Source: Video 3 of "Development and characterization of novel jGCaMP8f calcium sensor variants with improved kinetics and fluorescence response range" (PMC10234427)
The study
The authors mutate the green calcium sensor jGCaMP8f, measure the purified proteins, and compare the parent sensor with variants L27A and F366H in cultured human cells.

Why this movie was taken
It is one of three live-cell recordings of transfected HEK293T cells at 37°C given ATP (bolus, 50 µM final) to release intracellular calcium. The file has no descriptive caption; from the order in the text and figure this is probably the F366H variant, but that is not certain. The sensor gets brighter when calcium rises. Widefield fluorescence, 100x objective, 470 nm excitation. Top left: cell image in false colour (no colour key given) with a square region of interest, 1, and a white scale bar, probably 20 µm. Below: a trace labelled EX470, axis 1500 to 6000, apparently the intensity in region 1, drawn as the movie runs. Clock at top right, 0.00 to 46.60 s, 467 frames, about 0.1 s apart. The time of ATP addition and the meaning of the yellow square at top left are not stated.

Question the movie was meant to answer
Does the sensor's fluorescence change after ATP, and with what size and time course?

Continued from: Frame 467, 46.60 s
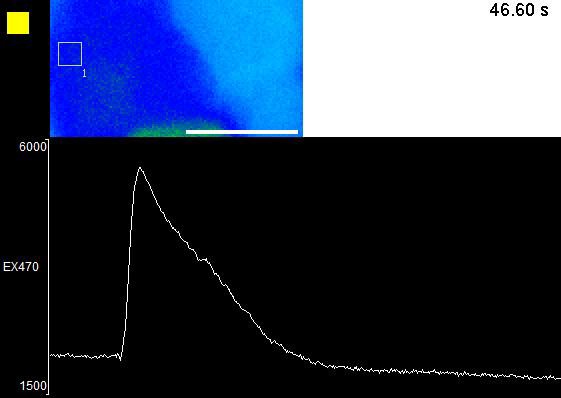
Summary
HEK293T cells keep resting calcium low by pumping it out and into the endoplasmic reticulum. From other work, ATP activates P2Y receptors, and Gq and phospholipase C make IP3, which opens calcium channels in the reticulum. Calcium-bound calmodulin then brightens the sensor's GFP.

Region 1 rested near 2,200 units until about 6.4 s. Its signal then rose, passing half its gain in about 0.8 s, and peaked near 5,500 at about 8.2 s. The climb slowed from about 7.6 s, as removal caught up with release, the sensor partly filled, or both. Clearance then won: half the gain was gone by a little after 14 s, and the signal recrossed baseline near 23 s, with no second release. The trace slipped on to about 1,780 by 46.6 s, although region 1 in the picture only returned to about its brightness before ATP. Cytoplasm beside, below and beyond the sharp border reached half its rise 0.3–0.7 s later and half its fall several seconds later. Pumping probably set most of the fall, with fading release or entry slowing it.

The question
Yes: sensor fluorescence rose by about 150% in region 1, in one pulse. It peaked about 2 s after onset, lost half its gain over the next 6 s and returned to baseline about 15 s after the peak. The flat trace before 6 s, the steep rise by 7.40 s, the peak and fall by 15.80 s and the return by 23.70 s show this clearly.

The answer for ATP is partial. The yellow square probably marks its addition, since the steep rise follows it here and in both companion recordings, but there is no ATP-free control and the delay is uncertain. Background light shifted at addition, so the true fractional gain and exact return time are uncertain. One region cannot separate sensor kinetics from cell calcium or compare variants.

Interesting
First, the ranking of regions reversed: cytoplasm around region 1 led at 7.40 s behind a sharp border, but the cytoplasm below was brighter by 15.80 s, and cytoplasm beyond the border still stayed above rest after 30 s. Different sensor amounts alone cannot explain this. Neighbouring or overlapping cells with different release and clearance probably can (fairly sure of the timing difference, less of the cause). Membrane labelling, confocal imaging and several normalized regions would test it.

Second, the decay was almost straight from 10 to 20 s. Fading release or entry, or pumps near maximum, could explain it (moderately sure). A pause near 14 s coincided with a small sideways shift of the cells, so it probably was not calcium. Calcium-free medium, SERCA block and a ratiometric dye would help.

Third, the trace ended 19% below baseline while region 1 in the picture did not, and the probably cell-free area stayed brighter than before ATP. Subtracting background that rose at ATP addition probably explains the mismatch (sure of the mismatch, fairly sure of the reason). Bleaching, focus drift, acidification or lower calcium may add to it. Raw intensities, a mock addition, a calcium-insensitive reference protein and final ionophore calibration would separate them.

